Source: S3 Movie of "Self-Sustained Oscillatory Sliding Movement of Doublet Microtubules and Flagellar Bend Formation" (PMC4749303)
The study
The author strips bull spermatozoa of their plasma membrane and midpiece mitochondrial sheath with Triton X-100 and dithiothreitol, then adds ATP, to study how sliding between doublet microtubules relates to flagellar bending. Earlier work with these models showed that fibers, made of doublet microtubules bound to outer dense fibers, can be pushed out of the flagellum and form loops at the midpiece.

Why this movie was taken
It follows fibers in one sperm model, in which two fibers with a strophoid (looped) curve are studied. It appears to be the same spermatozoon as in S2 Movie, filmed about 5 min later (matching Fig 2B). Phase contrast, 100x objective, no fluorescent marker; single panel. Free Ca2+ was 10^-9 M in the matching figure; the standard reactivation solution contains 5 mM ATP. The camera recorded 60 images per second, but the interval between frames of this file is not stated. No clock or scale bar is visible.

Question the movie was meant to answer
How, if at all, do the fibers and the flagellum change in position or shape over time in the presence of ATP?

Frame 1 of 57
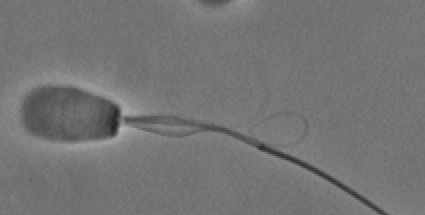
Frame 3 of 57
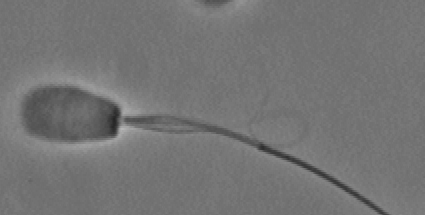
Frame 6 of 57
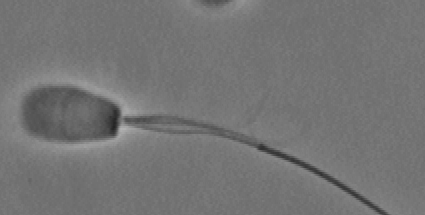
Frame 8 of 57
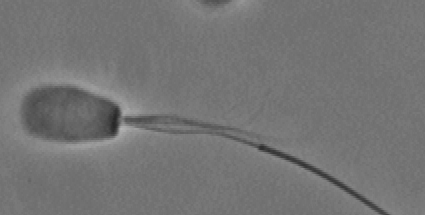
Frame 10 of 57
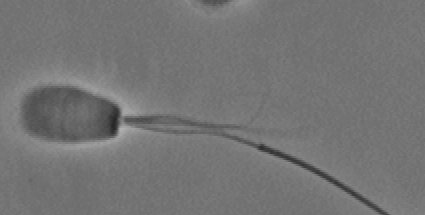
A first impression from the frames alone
The slow cycle seems to run in a fixed order from neck to loops, like a very slow bend wave passing through fibers that have left the axoneme. Seen: the concave-side strand flattens first (frames 1-6), the fork opens next (7-12), and the loops reach full height last (about 18-24). The return keeps this order: the strand starts to bow again by 12, the fork closes over about 21-36, and the loops are still sinking after 40. The summary treated these as a simultaneous trade of length between bundle and loops, but the strand is fully bowed by about frame 40 while the loops keep shrinking to 51-57. Inference: a phase lag along the fiber fits a propagating sliding or bending disturbance, or slow elastic and viscous transmission from a proximal driver, better than an instantaneous exchange. Onset of loop growth is uncertain because the outer loop is out of focus in frames 6-12, and only one cycle is shown.

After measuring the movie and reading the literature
Sperm fibers alternate; no neck-to-loop wave shown
In a stripped bull sperm the strand near the neck and the large escaped loops move out of step, but the order of events on the outward stroke reverses in an earlier movie of the same cell, so this fits the alternating fibers the author plotted in other cells better than a wave running from neck to loop.

The tests against a fixed neck-to-loop order come from two recordings of one cell, one partial cycle each. Several consecutive cycles, loop lengths in 3D and ATP dependence could not be tested.

Bull sperm stripped of membrane and mitochondria let doublet fibers escape from the midpiece and slide in and out. The first reader saw neck strand, fork and loops change in that order and proposed a slow wave through the escaped fibers.

The outward stroke in S3 begins as described. The concave strand is pulled straight between frames 1 and 3, the fork begins to open at 7, and the outer loop stands up by 14-18. The head does not drift, and the strand change is over twenty times the noise. In frames 4-10 the neighbouring bundle bulges sideways by up to 3.8 px, so slack may be held before the fibers peel away (inferred).

The rest does not hold. Fork and outer loop peak within a frame of each other and correlate best at zero to one frame lag (r about 0.97). On the return the fork is shut by frame 36, when the strand is only half re-bowed. Strand release and bundle displacement start within a frame or so along 75 px, so no moving front is resolved, although the re-bow is slightly later distally. The late loop shrinkage is genuine, but a closed fork cannot report further retraction.

In S2, filmed about 5 min earlier, half-rise comes at frame 16 for the loop, 28 for the fork and 41 for the strand: the reverse order. The fixed order thus repeats in 0 of 1 movie, which meets the reader's refutation test, with the caveat that S2 has one escaped loop and S3 two. S2 also limits my reading: fork and loop match only loosely there (r about 0.6), and the projected loop stays large for most of the time the strand is bowed.

What does recur is an offset in which the strand bow follows the loop maximum: 3 of 3 traced movies, two cells. It is clearest in S4, where the loop leads by about 20 of 106 frames (r=0.95), and weak in S2. Ishijima reports a neck fiber and a long loop alternately actuated and plots it with a similar offset in Fig 3C,D, nearer strict antiphase in Figs 4B and 5B. Fig 2B shows stills of this very cycle untraced.

I conclude that S3 is probably another example of that alternation (about 65%). Which doublets form the strand and what times them is not seen. A stick-and-unzip delay may add the first lag; it rests on one event.

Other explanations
1. Slow sliding or bend wave from neck through fork to loops. For: strand release leads the fork by about 8 frames in S3; small distal delay of the re-bow. Against: the S2 rise runs loop, fork, strand (16, 28, 41); the S3 fork closes before the re-bow; release is simultaneous within one frame over x=160-235. A wave whose direction differs between the two recordings, or one faster than about 75 px per frame, is not excluded. About 0.07.
2. Passive elastic or viscous transmission, or stick then unzip: slack released at frame 2-3 shows as a sideways bulge of the bundle at x=205-235 (up to 3.8 px, frames 4-10) until the fork peels at 7. For: seen in S3 and fits the first delay. Against: does not by itself explain the S2 order; one event. It can coexist with the best explanation. About 0.2 as the main cause.
3. Projection or focus artefact: tilt and defocus in frames 5-13 hide early loop growth, and could also distort the S2 loop timing. It cannot explain the strand-fork delay, which lies in focus. About 0.05 as the whole cause.

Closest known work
PMC4749303 (opened; the source) is nearest: same preparation, same alternation of neck fiber and long loop, plotted in other cells. Left as new: the S3 timings themselves, the fork timing and the bundle bulge before the fork opens. PMC10310797 (opened, passages read): oscillating dynein force in sea urchin axoneme fragments and doublet bundles; no escaped loops or timing along a fiber. PMC8048621 (opened, passages read): physical review citing Ishijima's sequential doublet activation; the passages read say nothing on extruded loops. PMC9232216 and PMC6249098 (abstract openings only, not opened): oscillating synthetic dynein-microtubule complex, and dynein switching between sides of the axoneme.

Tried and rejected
First kymographs and minima used display-scaled coordinates that missed the midpiece; repeated at native scale. Flagellum position at x=300 and 330 was too noisy. Automatic tip detection fails for the defocused outer loop in frames 8-13 and after 43; inner-loop row detection was patchy, so inner-loop timing is not used. In S2 five loop values (frames 16, 22, 25, 26, 46) were dropouts or misdetections and frame 45 was smoothed; I filled these by eye before the a check correlations, which are therefore approximate. The first S4 strand trace was mis-tracked and replaced by a check, where x=145 still has some bad frames and the maximum is read from x=150-160. My first draft said the S2 strand is bowed during retraction and that fork and loops move together; a check narrowed both.

